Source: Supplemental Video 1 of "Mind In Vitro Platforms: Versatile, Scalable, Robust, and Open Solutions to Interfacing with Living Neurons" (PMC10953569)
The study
The authors build an open-source, low-cost platform for recording from and stimulating living neurons in vitro with custom micro-electrode arrays (MEAs), and try it on several kinds of neural culture and tissue.

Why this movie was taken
It tests imaging and electrical recording at the same time, with the platform reshaped to fit an inverted microscope. Dissociated primary hippocampal neurons from embryonic rats (E18-E19) were grown for 12 days on a transparent indium tin oxide MEA and loaded with the calcium indicator Oregon Green 488 BAPTA-1 (green, brighter when calcium rises). No stimulation was applied. Single wide-field view, 488 nm laser illumination, acquired at 100 frames per second and down-sampled; playback is 5x speed. No clock or scale bar is visible in the frames seen. The yellow rectangle has the proportions of the paper's 0.57 x 0.82 mm analysis region and is probably that region. The paper does not say what the dark discs are.

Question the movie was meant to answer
Does the calcium signal of the unstimulated culture change over time, and if so, where and with what time course?

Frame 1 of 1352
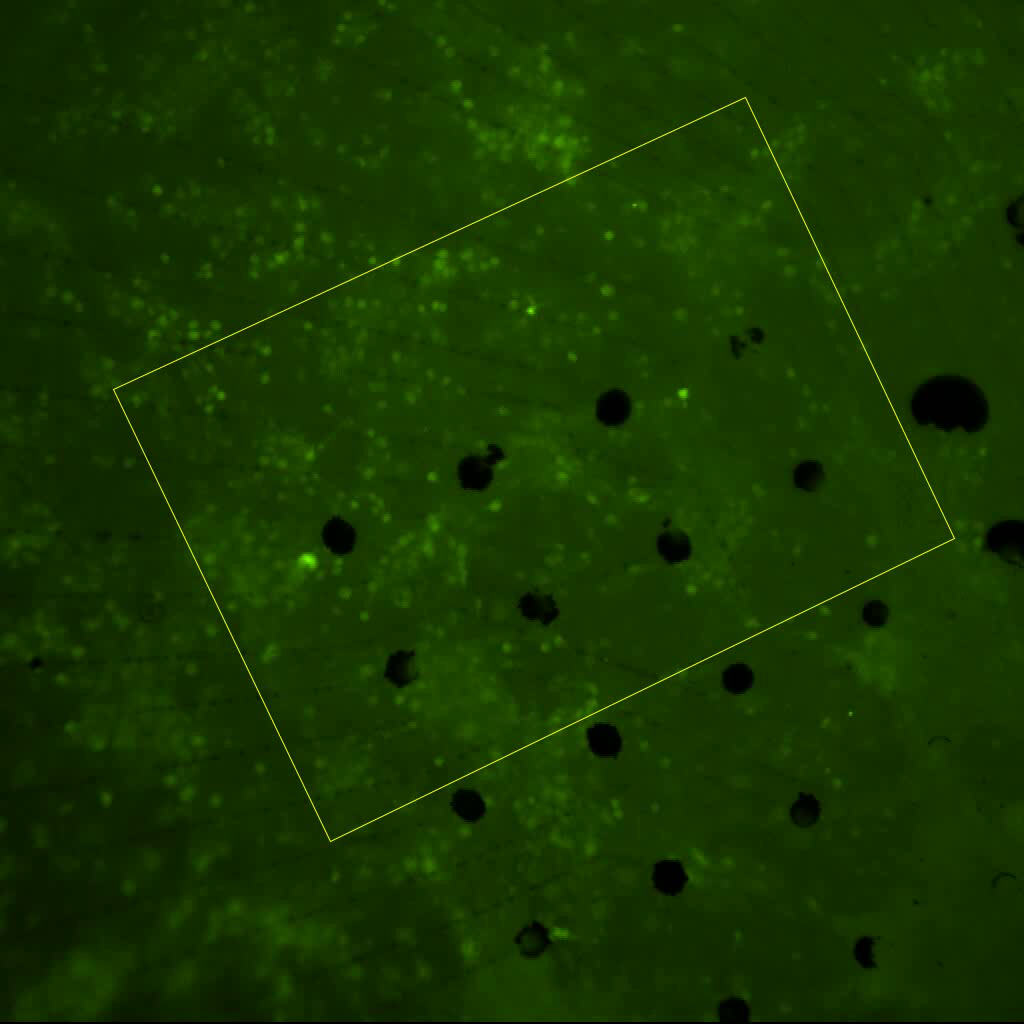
This culture is a network of embryonic rat hippocampal neurons that has had 12 days to rewire itself on a transparent electrode array. By this age, dissociated hippocampal neurons have usually formed excitatory and inhibitory synapses and often fire spontaneously, sometimes in network-wide bursts. Each spike opens voltage-gated calcium channels, and calcium enters faster than pumps and buffers can clear it. Oregon Green BAPTA-1 therefore reports firing indirectly, typically as a quick rise and a slower decay. With no stimulus applied, any coordinated change would have to arise within the culture itself.

In this frame the cells look close to resting: many small, round somata glow dimly, in loose clusters and singly, over a diffuse haze that is probably out-of-focus neurites, cells and residual dye. This indicator binds calcium tightly enough to fluoresce at resting levels, so dim somata need not be firing. A few much brighter spots could be cells with high calcium, heavy dye loading or poor health; one frame cannot separate these. Glia may also carry dye. The dark discs, many in regular rows, are probably opaque electrode sites that hide cells from view. This frame serves as a provisional baseline, since activity can only be judged from change over time.

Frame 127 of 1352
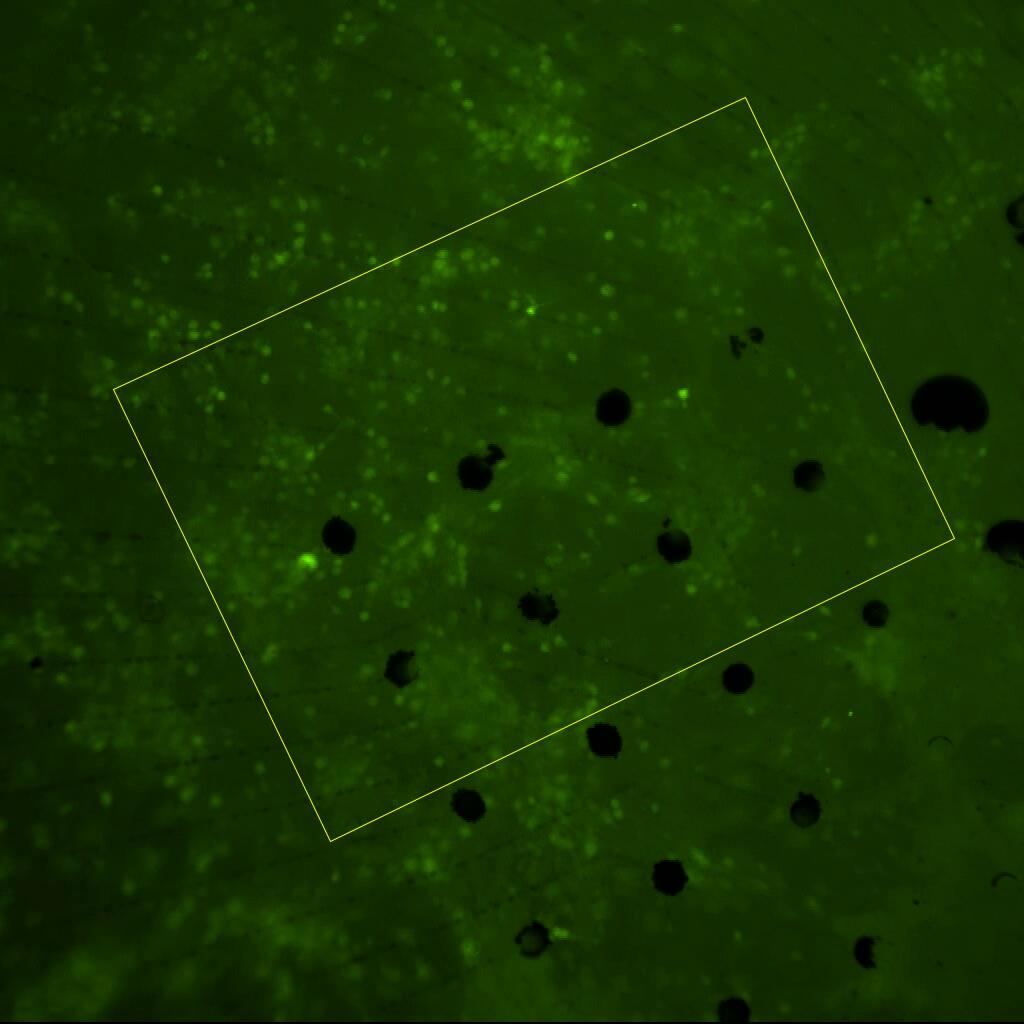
The network stays near its resting calcium level over this interval, with no burst shared across the culture. Most somata hold nearly the same brightness, apart from a slow dimming of the whole field by about 2 percent, probably bleaching or illumination drift. The culture is probably between network bursts, when pumps and exchangers hold calcium low.

Sparse firing is going on all the same. One soma, in a cluster just outside the outlined region, brightens by about a fifth near frames 25, 45 and 85 while the cells beside it do not, then fades over a few tens of frames each time. It is probably firing brief spike trains of its own that fail to recruit the network. Weaker firing elsewhere could go unseen, because a single spike adds little to this indicator's resting glow.

The few very bright cells, including the one beside an electrode, keep their brightness. That argues against their having been caught at the peak of a brief transient in the first frame, and favours heavy dye loading or persistently raised calcium, perhaps in unhealthy cells.

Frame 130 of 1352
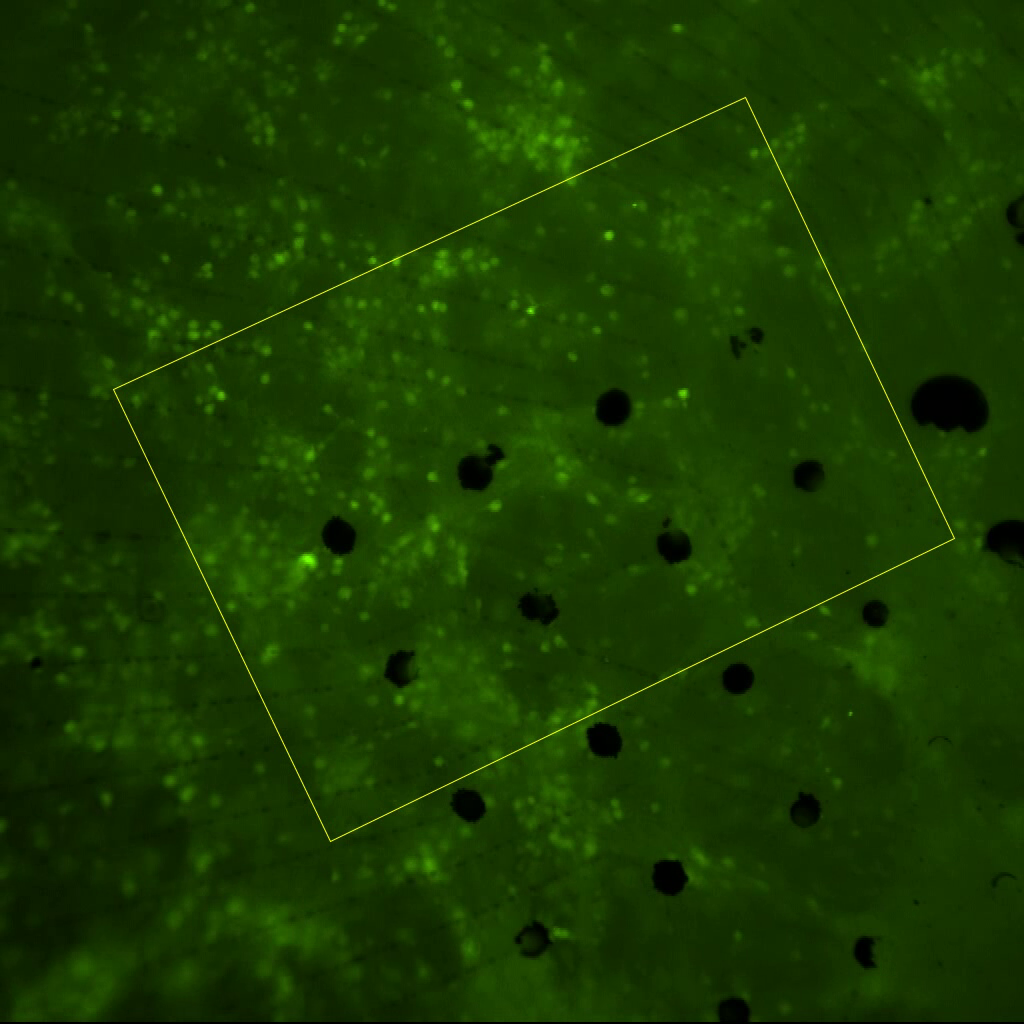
The culture has just fired together: calcium rises in neurons across almost the whole field within three movie frames, the first network burst seen here. Somata in well-separated clusters brighten at once, and so does the haze around them, so much of that haze probably comes from calcium-responsive neurites and out-of-focus cells rather than residual dye. Sparsely populated patches change less and now look darker by contrast, which argues against a simple flicker of the laser.

With no stimulus, the likely cause is recurrent excitation: a few spontaneously active neurons recruit others through glutamatergic synapses, and the resulting spike volleys open voltage-gated calcium channels faster than calcium can be cleared. No starting point or travelling front is resolved, so spread is probably faster than this sampling. Such speed fits synaptic recruitment better than a slow glial calcium wave. The preceding quiet was therefore an interval before a burst, not an inactive network.

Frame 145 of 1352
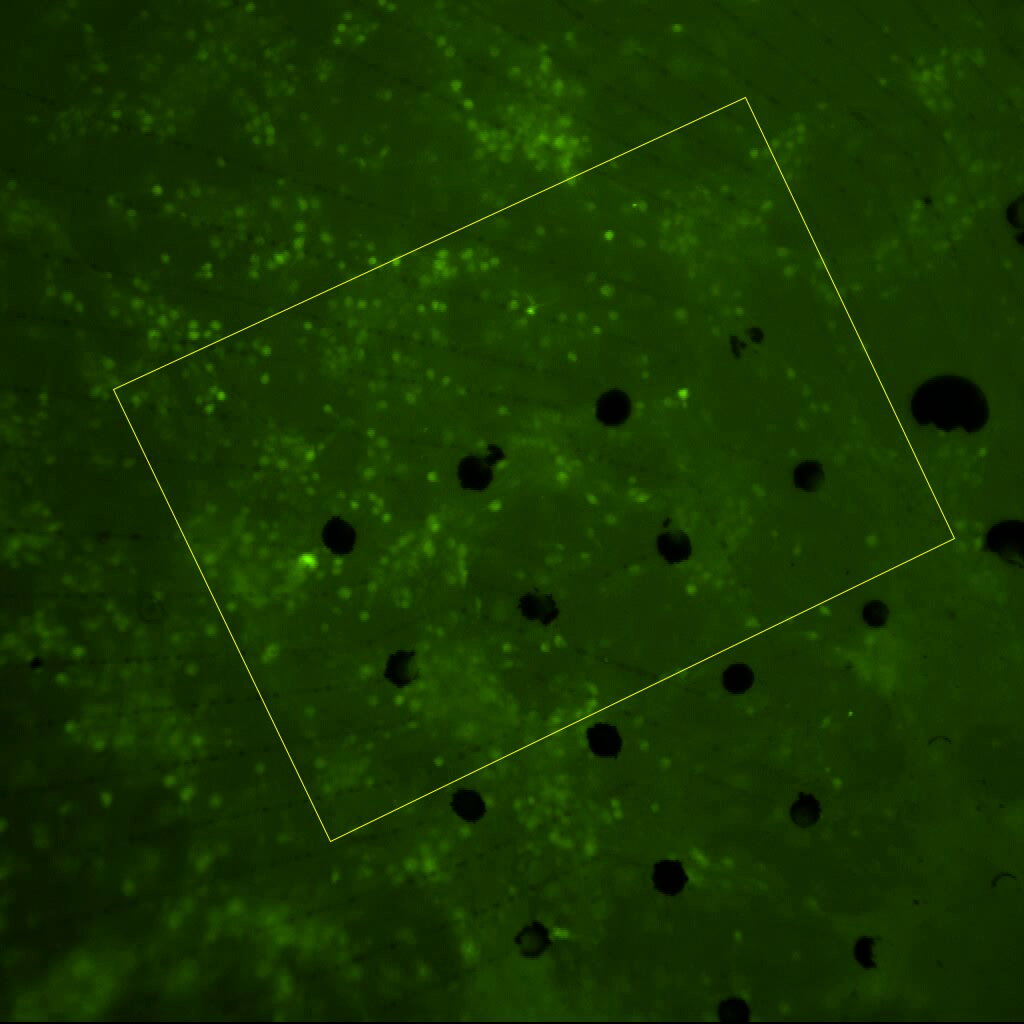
The burst is over or nearly so, and the neurons are clearing the calcium it let in. The haze reached its peak within three movie frames and the somata needed about three more, so the rise was fast; the fall is slower. By the end of these fifteen frames the haze has lost roughly three quarters of its extra signal, while somata still keep about half to two thirds of their excess over it. A fast rise and slow decay are expected when a brief spike volley loads calcium quickly and membrane pumps, sodium-calcium exchangers and uptake into the ER and mitochondria remove it more slowly. The lead of the haze fits thin neurites, which have more membrane per volume than cell bodies, although out-of-focus light makes this tentative. The dye's tight binding probably prolongs both decays.

No cluster re-brightens, so there is no sign of a second volley. Firing probably stopped because excitatory synapses ran short of releasable vesicles and potassium currents hyperpolarized the cells, perhaps with help from inhibition; the movie cannot separate these. Bleaching is far too slow to explain the fall: the field dimmed only about 2 percent over the 127 frames before the burst. The very bright cell beside an electrode still stands out.

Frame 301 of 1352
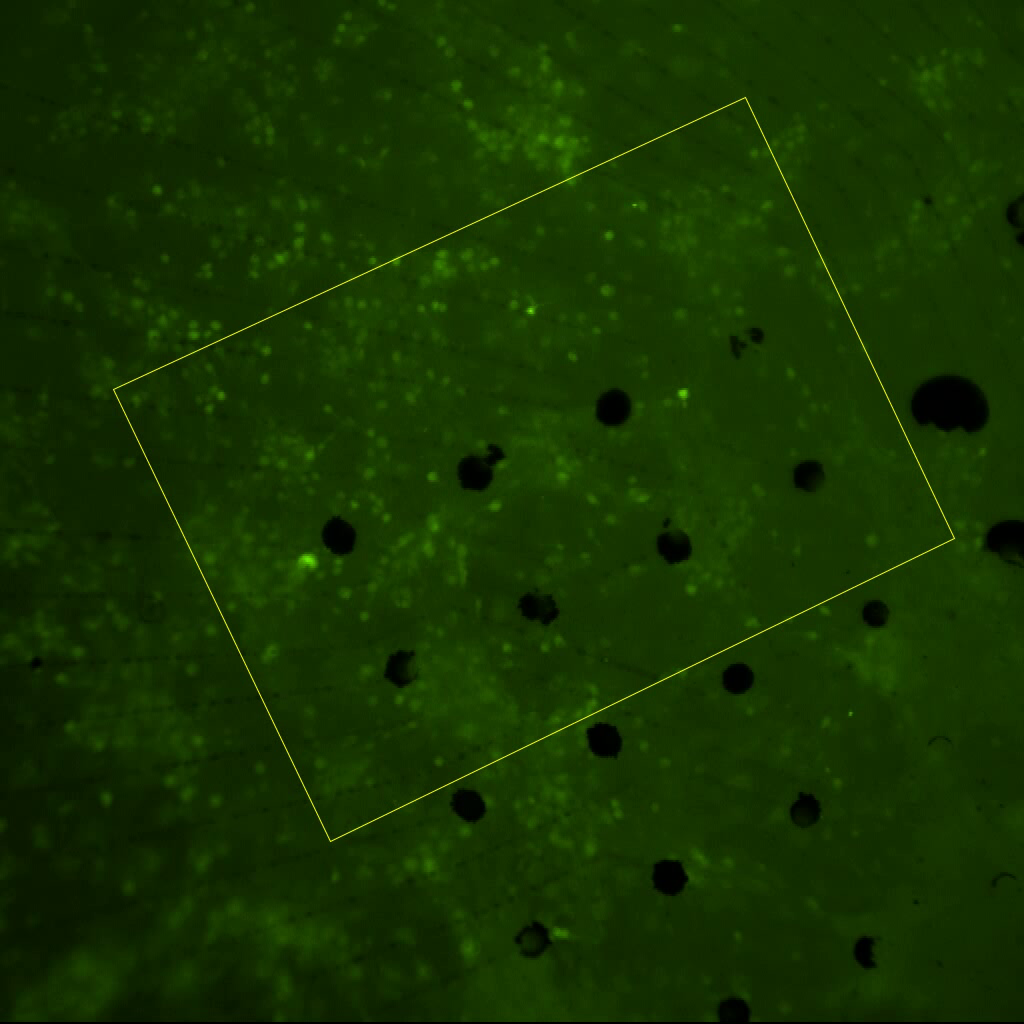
The neurons have finished clearing the burst's calcium, and the network has settled back into quiet. Somata and haze lose most of their remaining extra signal in the first 25 to 50 movie frames, then hold nearly steady. Recovery is thus far slower than the rise but much shorter than the quiet that follows, as expected if pumps and exchangers work against a finite load with no new spike volley adding to it. The steady level afterwards fits restored resting calcium better than continued bleaching or cell damage.

Some somata that stood out during the decay, including isolated ones, now fade toward their neighbours, so their brightness was largely activity. The cell beside the electrode and a few others stay bright, strengthening the case for heavy loading or chronically high calcium.

No second network burst is seen. Synaptic vesicle pools and excitability are probably recovering, though quiet alone cannot show this, and sparse single spikes could go undetected.

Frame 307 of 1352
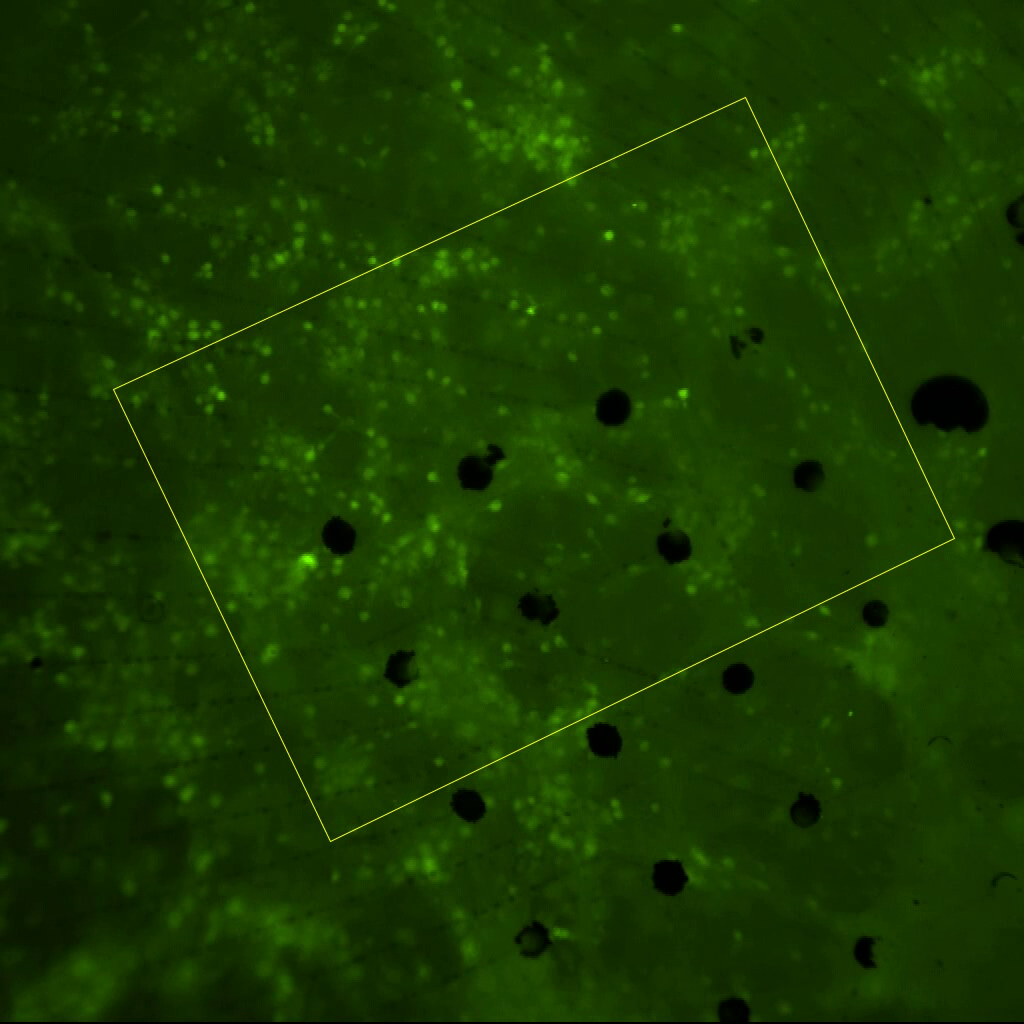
The network fires a second burst, so the quiet after the first was a pause from which it recovered. Neurons across the field load calcium again within about six movie frames. Somata and neurite haze are already brighter in well-separated clusters by frame 304, then climb further. This graded rise probably reflects calcium adding up over several spikes in each cell, though the dye's own lag could contribute. The climb is uneven: the haze beyond the electrode rows has made slightly more of its rise by frame 304 than the dense clusters farther from them. That could mean earlier recruitment or faster-rising neurites, and one partly risen frame cannot tell which, so where the burst began remains unknown.

The same dense clusters respond as before, while sparse patches again change little, which suggests that largely the same connected population is recruited. About 174 frames separate the two onsets. During that pause, synaptic vesicles probably refilled and slow potassium currents faded until spontaneous firing could again ignite recurrent excitation. Two bursts do not establish a regular rhythm. The bright cell beside the electrode does rise, by about 16 percent against about 26 percent in its neighbours, consistent with a responsive but heavily loaded or chronically calcium-rich cell.

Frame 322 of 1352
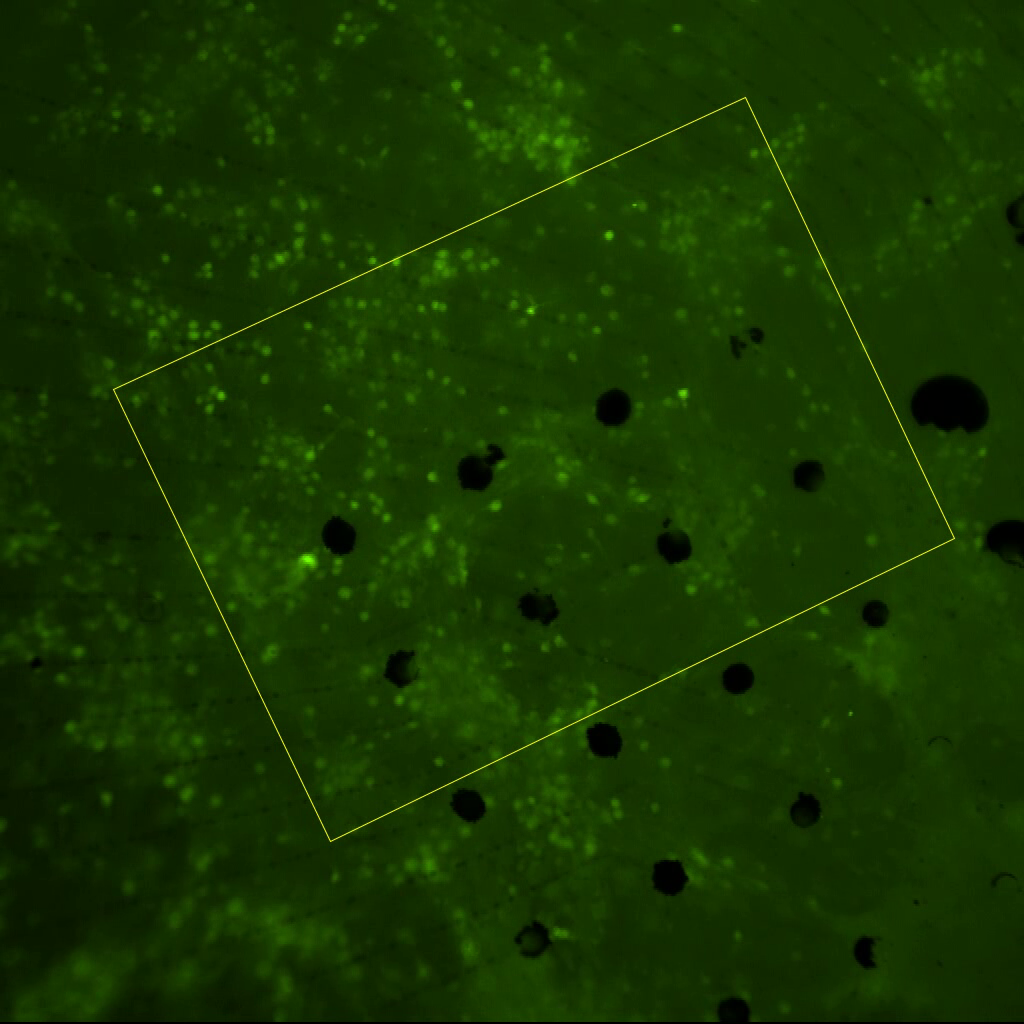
The second burst lasts longer than the first before clearance takes over. Haze stays near its peak until about frame 313, some twice as long as in the first burst, so the neurons probably kept firing through that time. Many somata go on gaining contrast against the haze until about frame 316, and are barely below that level at the end, by when the haze has lost more than half its extra signal. Firing has then probably ended or fallen too low to offset extrusion and uptake.

The total calcium signal of this burst is roughly one and a half times that of the first, so network bursts are repeatable in where they occur but not in how long they last. A longer spike volley should use up more synaptic vesicles and drive potassium currents harder, so recovery may take longer this time.

Haze again falls ahead of the somata. If real, this fits thin neurites clearing calcium faster, because they have more membrane per volume than cell bodies; out-of-focus light makes this tentative. The cell beside the electrode stays bright.

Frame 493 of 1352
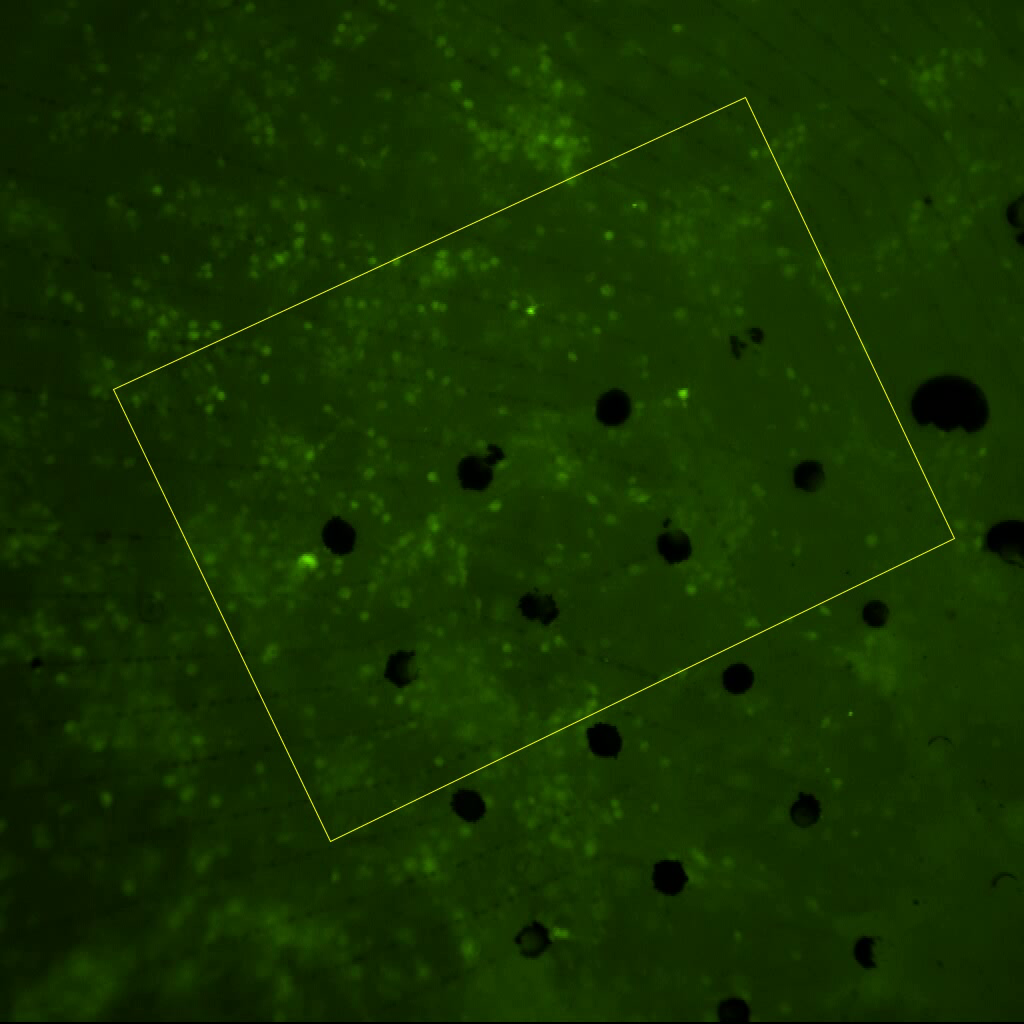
The network has cleared the second burst's calcium and returned to quiet. Neurons lose much of their remaining extra signal within about 30 movie frames, fade a little more over the next several dozen, then hold nearly steady. This second slow return shows that the cells still handle a burst-sized calcium load. Somata now account for most of the dimming, which modestly supports the idea that neurites cleared first. An isolated soma that was bright during the decay fades strongly, so it was probably recruited, whereas the cell beside the electrode and two other bright spots persist.

No third burst appears, although about 190 frames have passed since the second began, already longer than the first interval of 174. Because calcium outlasts firing, a large burst would probably have left a visible tail. The network therefore does not keep strict time. One candidate reason is that the second burst was the longer of the two and left synapses more depleted or potassium currents stronger; another is that chance spontaneous firing has not yet ignited recurrent excitation. This one longer pause cannot decide between them.

